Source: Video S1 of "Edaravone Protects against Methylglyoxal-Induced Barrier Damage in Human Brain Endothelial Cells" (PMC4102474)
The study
The authors use cultured human brain endothelial cells (hCMEC/D3 line), a simplified model of the blood-brain barrier, to test what methylglyoxal, a reactive carbonyl compound, does to the cells, and whether the drug edaravone alters the response.

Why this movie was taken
To follow the shape of living cells, without labels, during treatment with 600 µM methylglyoxal; Video S2 is the matching co-treatment with 3 mM edaravone. Cells grow on collagen-coated glass-bottom dishes. Single panel: a holographic phase contrast image of one culture area, drawn as a tilted 3D surface. There is no fluorescent marker; colour and relief both show cell height (optical thickness), from black (-0.98 µm) through cyan to white (10.60 µm). Pictures were taken every 30 min until 4 h (9 frames); no clock is printed. The horizontal scale bar is 281.5 µm long.

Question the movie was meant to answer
Do the shape, spread area and height of the cells change during methylglyoxal treatment, and if so, when and in which cells?

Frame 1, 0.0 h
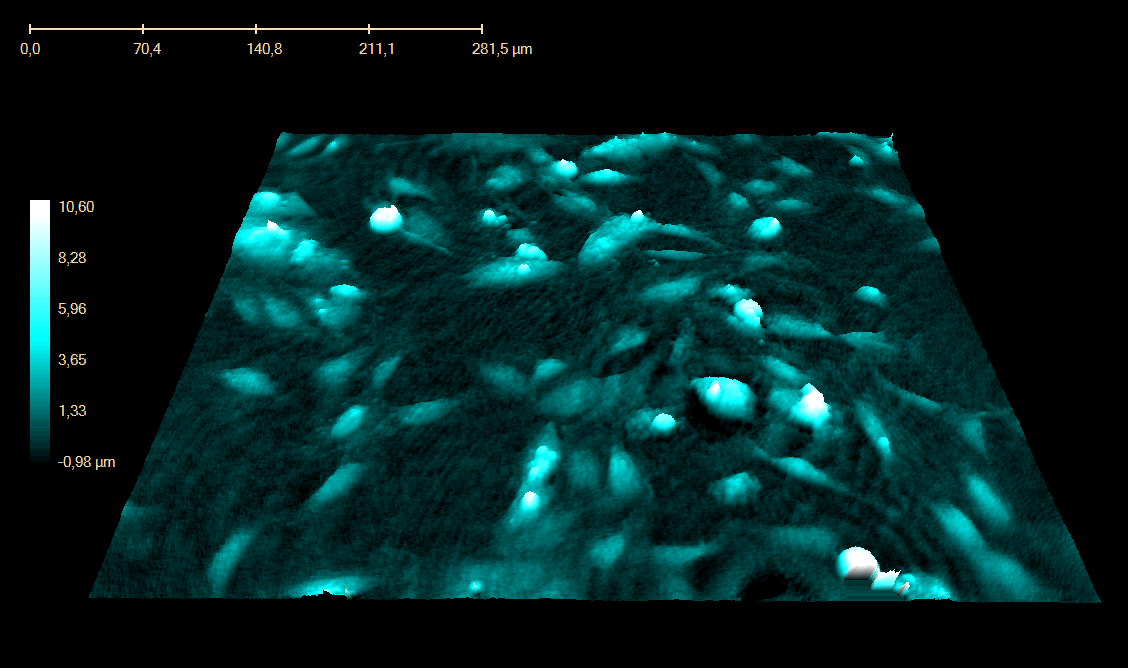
These human brain endothelial cells are spread and adherent at the start, as expected of a barrier-forming cell type. In the vessel wall, such cells flatten over their matrix, hold it through integrins and seal to their neighbours with VE-cadherin adherens junctions and claudin-5 tight junctions, although this cell line makes little claudin-5 (PMC7449095). Cortical actin supports both attachments, and myosin tension on that actin must stay balanced by adhesion for a cell to remain flat.

Methylglyoxal, a by-product of glycolysis, modifies mainly arginine and also lysine residues; the glutathione-dependent glyoxalase system normally clears it. The experiment asks whether 600 µM overwhelms the cells enough to change their shape, which could involve damaged adhesions, altered contractility or dying cells.

Most cells now are low ovals or spindles that peak at roughly 3–5 µm in optical height, several with tapering processes. The mounds are probably the nucleus and surrounding cytoplasm, while the thin margins sink into the background, so junctions and confluence cannot be judged. A minority, about a fifth of the mounds, are already compact and above 7 µm, some near the top of the scale. These may be dividing, poorly attached or dying cells, and one frame cannot separate these. They are the baseline against which any later rounding must be counted, since methylglyoxal has had little or no time to act.

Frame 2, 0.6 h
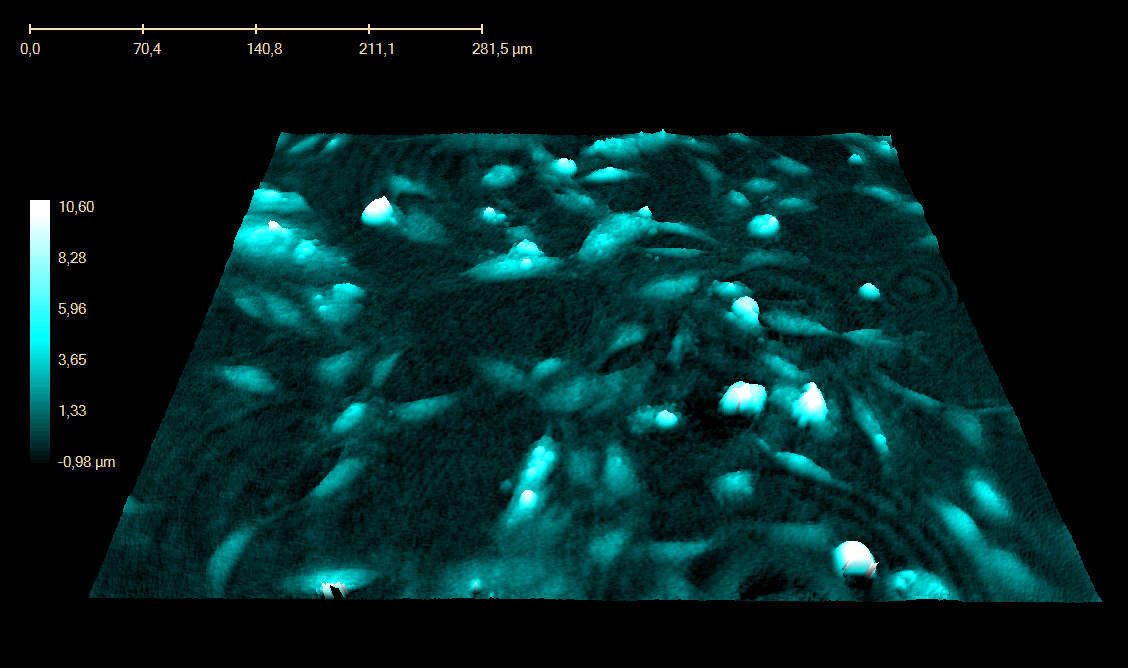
Most of the endothelial cells still hold their spread shape after about half an hour in methylglyoxal. The low ovals and spindles keep their outlines, positions and tapering processes, so their adhesions still balance cortical tension, and any early chemical damage has not yet become a change of shape.

The clear exception is one large cell right of centre, already raised at the start. Its broad dome has drawn into a narrower, taller mound with a lumpy top, now near the limit of the scale. A smaller footprint with greater height suggests that the cell is pulling the same contents together, probably through actomyosin contraction with loss of attachment, rather than swelling. Its exact height is uncertain because the phase reconstruction can fail on steep cells. Methylglyoxal may have tipped a weakly attached cell, but mitotic rounding or death already under way would look alike. The other compact cells mostly persist, so this is not yet a population response.

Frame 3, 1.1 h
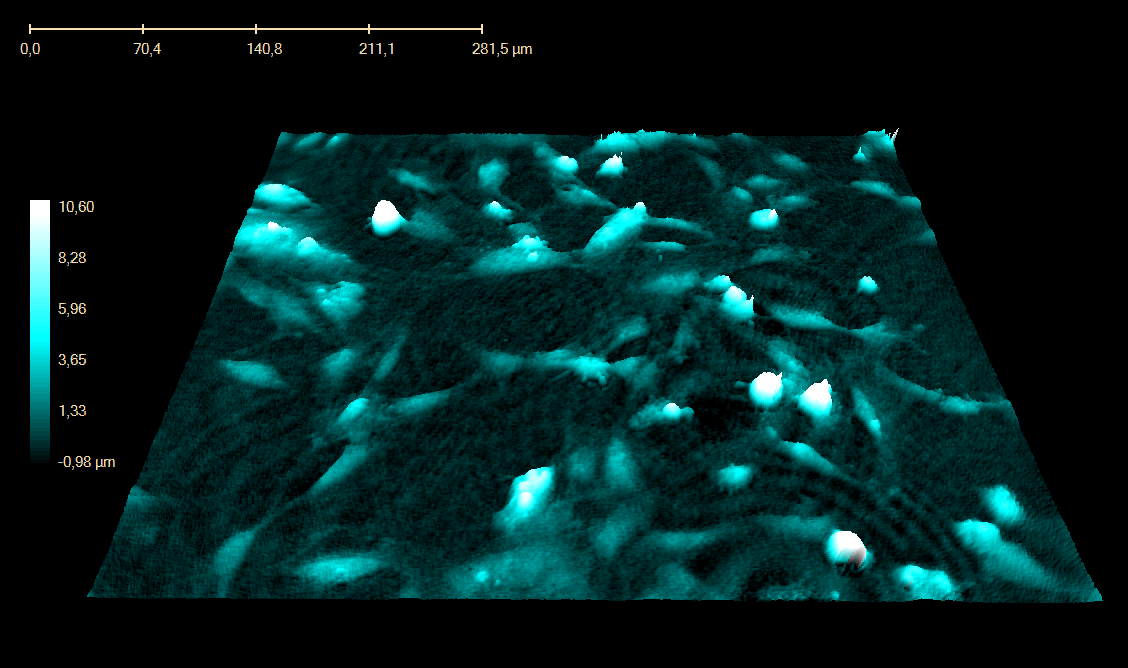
Contraction is now spreading to endothelial cells that were still spread half an hour ago, so the response is no longer confined to cells that started tall. The long cell at lower centre has drawn in its far end and become a short, thick mound. A low, broad cell near the middle has gathered into a narrower, higher body with small projections, probably retraction fibres where adhesions still hold. A spindle at the far edge has also become a compact, tall cell.

Loss of spread area together with gain in height suggests that cortical actomyosin tension is winning over integrin attachment. Methylglyoxal could shift that balance by raising contractility or by damaging adhesion proteins or collagen, but the movie cannot tell which. Right of centre, the lumpy tall cell has smoothed into a rounder dome, which fits continued rounding, with mitosis still possible. Several cells changing within one interval makes chance division a weaker explanation overall, yet most low ovals and spindles remain spread, so sensitivity differs from cell to cell.

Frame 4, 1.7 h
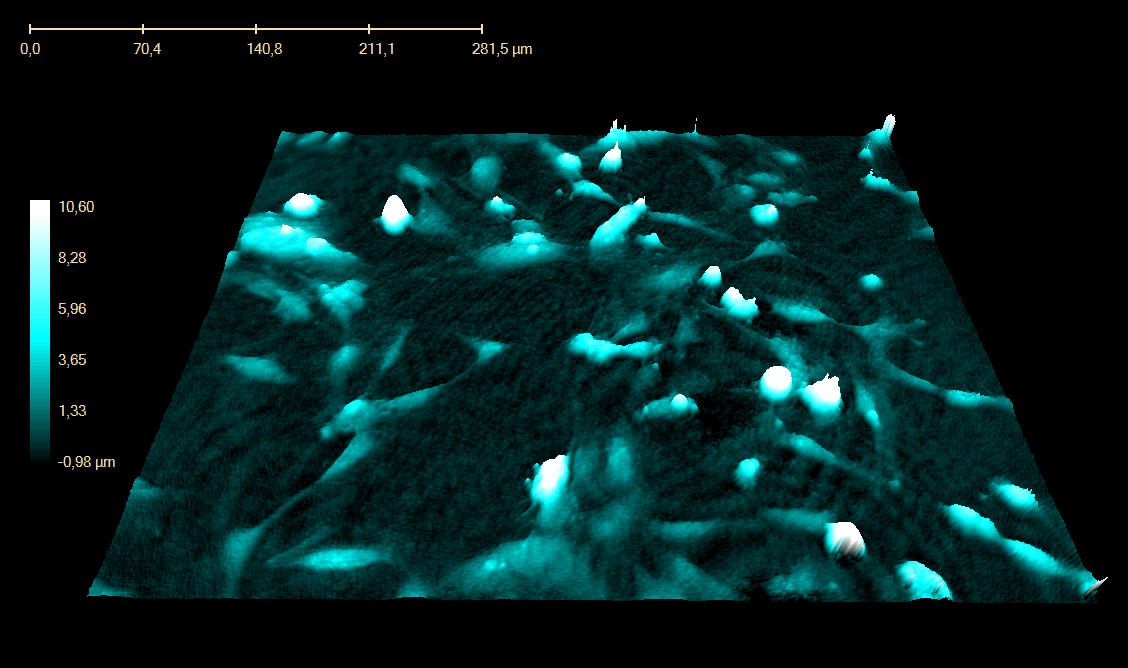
Retraction is now pulling endothelial cells away from their neighbours as well as making them taller. The cell near the middle has withdrawn the long process that appeared to reach a neighbour on its left. Its body is now a thick, raised bar, the neighbour has narrowed to a small tapered body, and bare-looking substrate lies between them. If the two were joined, tension has probably overcome cadherin contacts as well as matrix adhesions, although very thin lamellae would escape detection.

The lower-centre cell has grown taller, with small knobs at its edge that could be blebs or retraction remnants. A low oval at the upper left and a small cell above the right-hand group have risen into domes. The smooth round cell right of centre still shows no cleavage, which weakens mitosis without excluding it. Many low spindles keep their shape and long processes, so the response is recruiting cells one by one, perhaps according to adhesion strength or methylglyoxal-clearing capacity.

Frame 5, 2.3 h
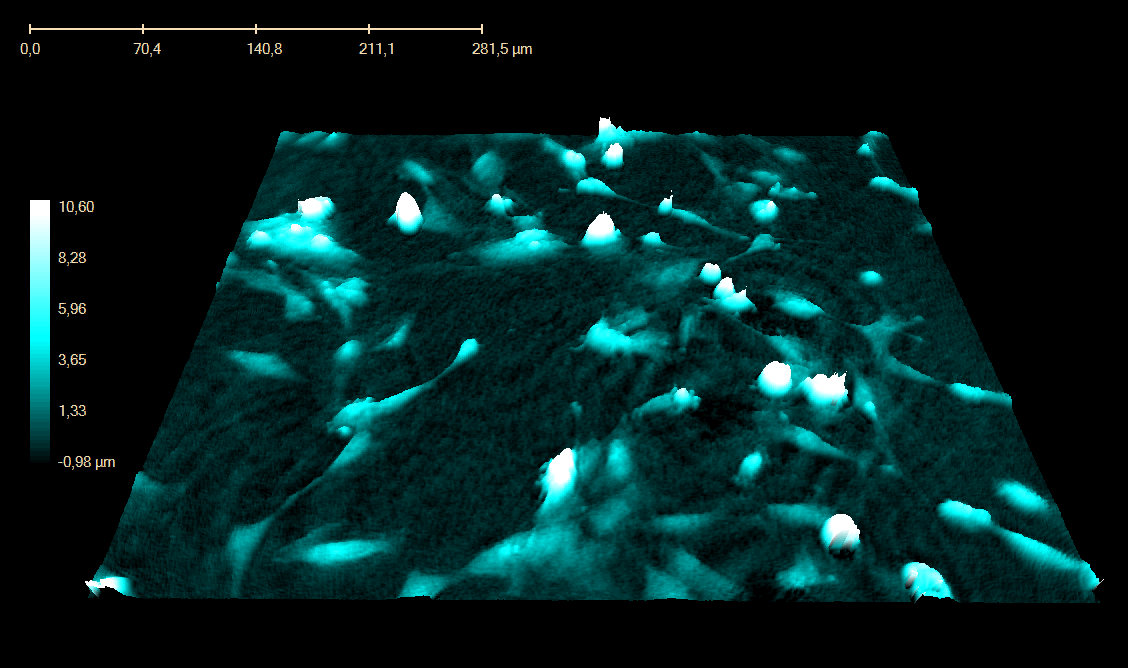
Rounding has now reached completion in an endothelial cell that was still elongated half an hour ago. The thick spindle in the upper middle of the field has drawn together into a tall, narrow-based dome at the top of the scale, and a small tall body near its former far end now stands apart beside the next spindle. Once its end adhesions released, cortical tension probably gathered the body quickly.

Left of centre, the neighbour that lost contact with the middle cell has continued to contract. Its fan-shaped margin is gone and its body is a smooth bulb, with about 60% of its starting footprint and more than twice its starting height (about 7 µm against 3 µm). The bulb is pulled toward two other low cells, which have themselves drawn together into a thicker mass and hold it by a stalk. This fits a retracting cell that released its adhesions and contacts on one side but kept those on the other.

The middle cell has not rounded further. Its bar is lumpier and only slightly lower, and it now abuts a low oval cell that adds to its apparent breadth, so its retraction has probably stalled. The smooth round cell right of centre remains undivided about an hour after rounding, making normal mitosis less likely, though arrest or slow death is possible. Many low spindles still hold their spread shape.

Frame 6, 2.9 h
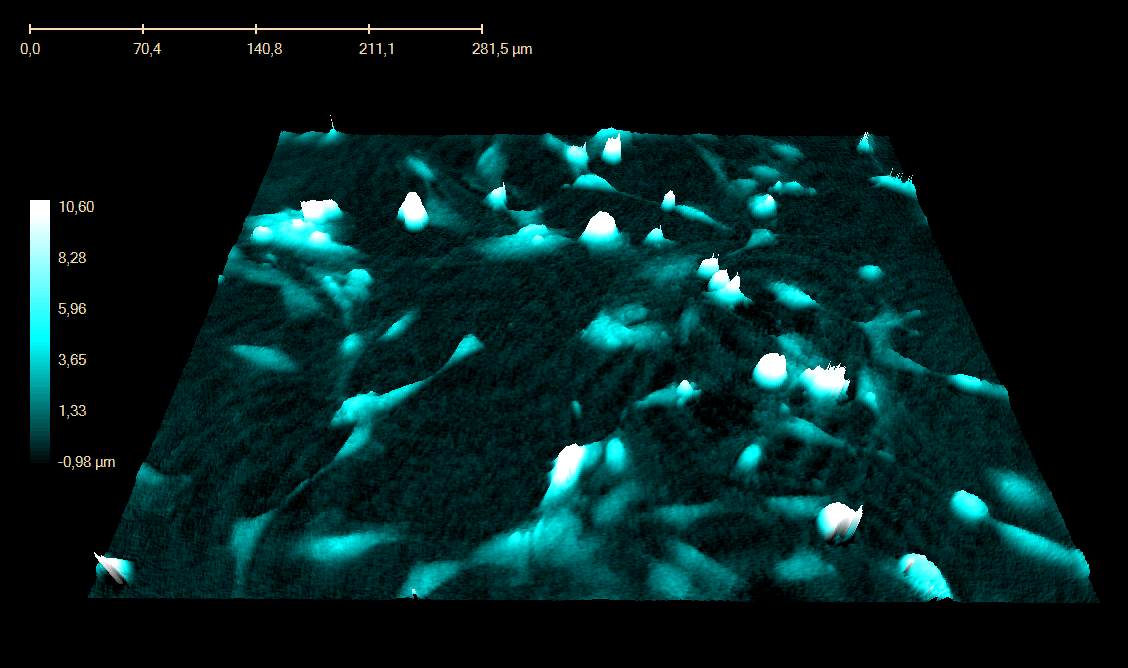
Contraction continues in single endothelial cells, but the population as a whole gains little new height. Near the lower right edge, a cell that lay end to end with a long spindle has shortened into a more compact oval without becoming taller (about 8 µm before and after). The saddle between the two has thinned slightly, yet a low neck still reaches the spindle, so the cells are pulling apart without clear proof that they have let go.

Beside the tall lower-centre cell, a low cell lying between it and a small oval neighbour has thickened into a ridge against it, and the oval has itself become narrower and taller. Contraction is therefore crowding these neighbours together. Several small cells in the upper field have also gained height, though spikes on the tallest reflect phase errors.

The middle cell has stopped contracting. Its peak dips only slightly, from about 7.5 to 7 µm, over an unchanged footprint, and several other cells dip by a similar amount, so this is not clear re-spreading; it remains nearly twice its starting height. The bulb left of centre has a slightly wider, angular tip but stays far smaller than at the start. The tall lower-centre cell has lost its edge knobs but remains elongated and anchored. The round cell right of centre is still undivided, favouring arrest or injury over normal mitosis.

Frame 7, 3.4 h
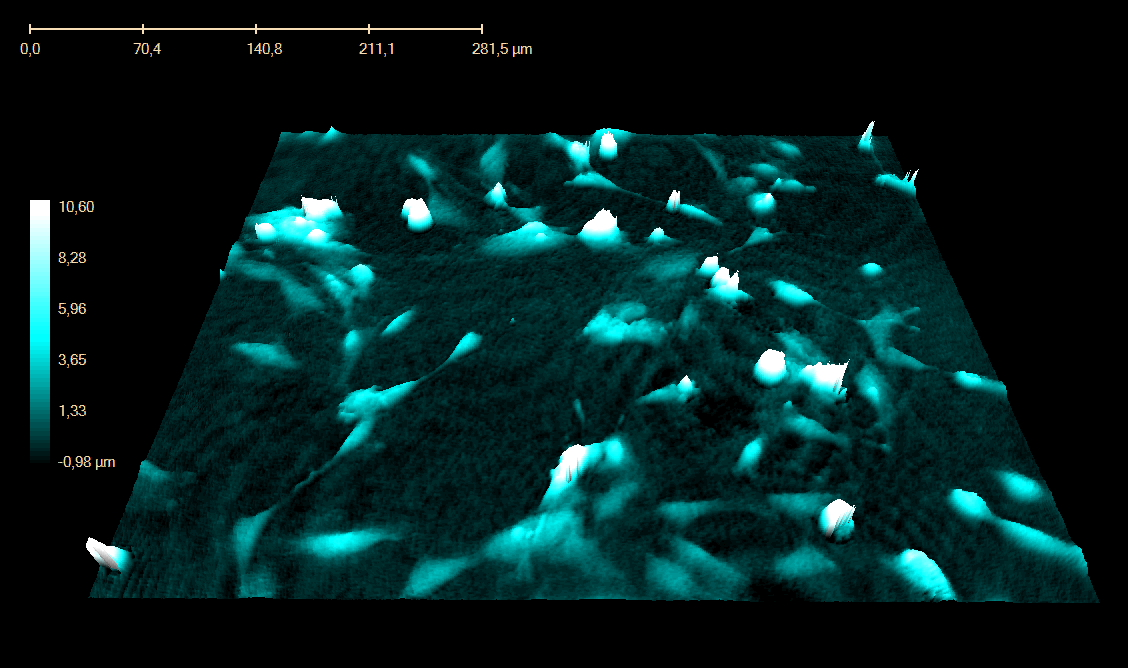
Recruitment of endothelial cells into rounding has slowed: no clearly spread spindle collapses into a dome in this half hour. The tall cells mostly stay tall and in place, so they have neither re-spread nor visibly detached. One tall cell in the upper left has become blunt and two-lobed at its top. A phase error on so steep a cell is likely, although a change in its surface or a division cannot be excluded. The cells that remain low probably have stronger adhesion or clear methylglyoxal better, although a slower response is equally possible.

The middle cell keeps its footprint and its peak of about 7 µm, with a more distinct lobed outline that includes the low oval beside it. It is holding a partly contracted state rather than relaxing. The small oval cell below the right-hand group is also steady, as a narrow tapered body.

The tall lower-centre cell remains contracted, and the ridge beside it is now higher and nearly continuous with the small oval neighbour. This is probably the low cell that lay between them, squeezed upward as the group drew together, though height alone cannot show a junction. A fine isolated rod lies near the place where the lower-centre cell's far end was first attached and could be membrane left behind by its retraction. The round cell right of centre is still undivided.

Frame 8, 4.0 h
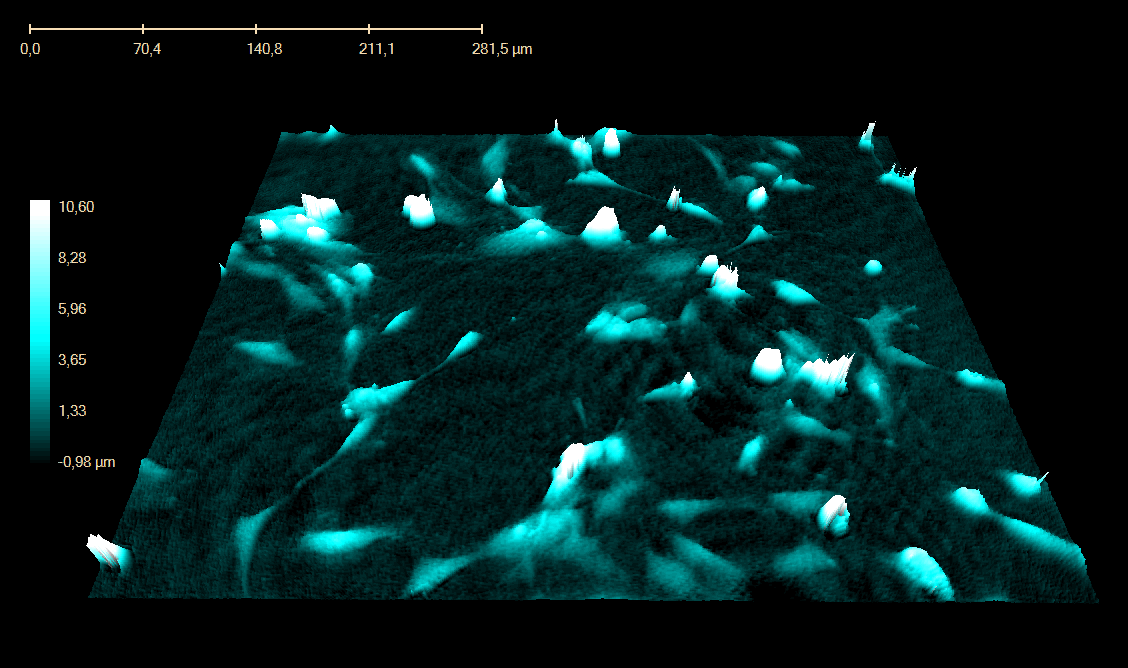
By this last step the endothelial cells have settled into a mixed state, with little further change: no spread spindle collapses in this interval. The thick cell at the lower right edge gains about 1 µm in height while keeping its elongated base, and a small cell at the upper right narrows, so weak contraction continues. New spikes on the tall right-hand cells are phase errors, not growth.

The contracted cells have neither re-spread nor clearly detached, so some attachment probably remains. The middle cell stays lobed and partly contracted, at nearly twice its starting height. Raised material still joins the lower-centre cell to its neighbour, favouring a lasting contact or a squeezed cell between them. The round cell remains undivided about two and a half hours after rounding, which makes normal mitosis unlikely.

Overall, contraction began within the first hour, was strongest between about one and two hours, then slowed. The share of the field standing above 6 µm roughly doubled, from about 2.5% to 5%, with most of the rise complete by the label 2.3 h, while the area covered by raised cell bodies fell by about a quarter. The response is graded as well as scattered: about two-thirds of the initially low cells that could be followed are more than 25% taller, yet about half of them remain low. This fits uneven tolerance of methylglyoxal, but without an untreated control the movie cannot prove the cause or show whether rounded cells are dying.

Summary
Brain endothelial cells stay flat while integrin adhesions to the matrix and cadherin contacts with neighbours balance actomyosin tension. In this movie that balance shifted cell by cell during methylglyoxal exposure. At 0 h most cells were low ovals or spindles, with about a fifth already tall. By 0.6 h one raised cell right of centre had drawn in, and it was a compact dome by 1.1 h, when the lower-centre cell had also shortened and thickened. Between 1.1 and 2.3 h, processes withdrew, low cells left of centre drew together and a thick spindle in the upper middle became a dome. After that there was little new rounding, but neighbours beside the lower-centre cell were crowded into a ridge. Contracted cells mostly stayed in place, and many low cells kept their processes. Contractility beating adhesion is the likely mechanism, but neither was measured. In other cells, partial loss of adhesion is enough to trigger actomyosin-dependent rounding with retraction fibres (PMC10165398). Methylglyoxal could raise tension, weaken adhesions, modify the collagen or injure cells.

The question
Yes, strongly in a subset and mildly in many more. The area above 6 µm rose from about 2.5% to 5% of the field, mostly between 0.6 and 2.3 h, while the area above 1 µm fell from about 30% to 22%. Clear cases are the cell right of centre and the lower-centre cell (0 to 1.1 h), the cell beside the lower-right spindle (0.6 to 1.7 h), the left neighbour of the middle cell (1.1 to 2.3 h) and the upper-middle spindle (1.7 to 2.3 h). Of 27 initially low cells that could be followed, 19 were more than 25% taller at the end, yet 13 stayed below 4.5 µm.

The movie answers the question partly. Thin margins are hidden, the tallest cells saturate the scale or carry phase errors, and the field drifts. Times are the labels; at the stated 30 min spacing the last picture described falls near 3.5 h, and a ninth picture shows no new rounding. In the edaravone co-treatment movie the same measures changed less (above 6 µm, 0.1% to 0.4%; above 1 µm, 26% to 25%), but that field was already flatter at its first picture. With no untreated control, neither movie can show that methylglyoxal caused the changes.

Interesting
1. Thin tethers remain between separated cell bodies. At lower left, two bodies are joined by a fine thread that shows from about 1.1 h, sharpens by 1.7 h and persists to the end. It could be a retraction fibre or a surviving junction. The thread is clear, its identity unknown. Staining VE-cadherin, actin and integrins would separate these.

2. Contraction can stall partway. The middle cell rose from about 4 to 8 µm by 1.7 h, then held near 7 µm in a lobed shape without rounding or returning to its starting height. Remaining adhesions or contact with the neighbouring oval may hold it. I am fairly sure of the stall, unsure of the cause. Membrane-dye imaging with a viability dye, then a Rho-kinase inhibitor, would test this.

3. Neighbours differ in sensitivity, and the rounded cell right of centre showed no division for about two and a half hours. The difference is clear; uneven glyoxalase activity, adhesion or cell-cycle stage are guesses. A glyoxalase-1 reporter, a cell-cycle reporter and a caspase dye, followed in the same cells beside untreated controls, could distinguish tolerance, mitotic arrest and death.

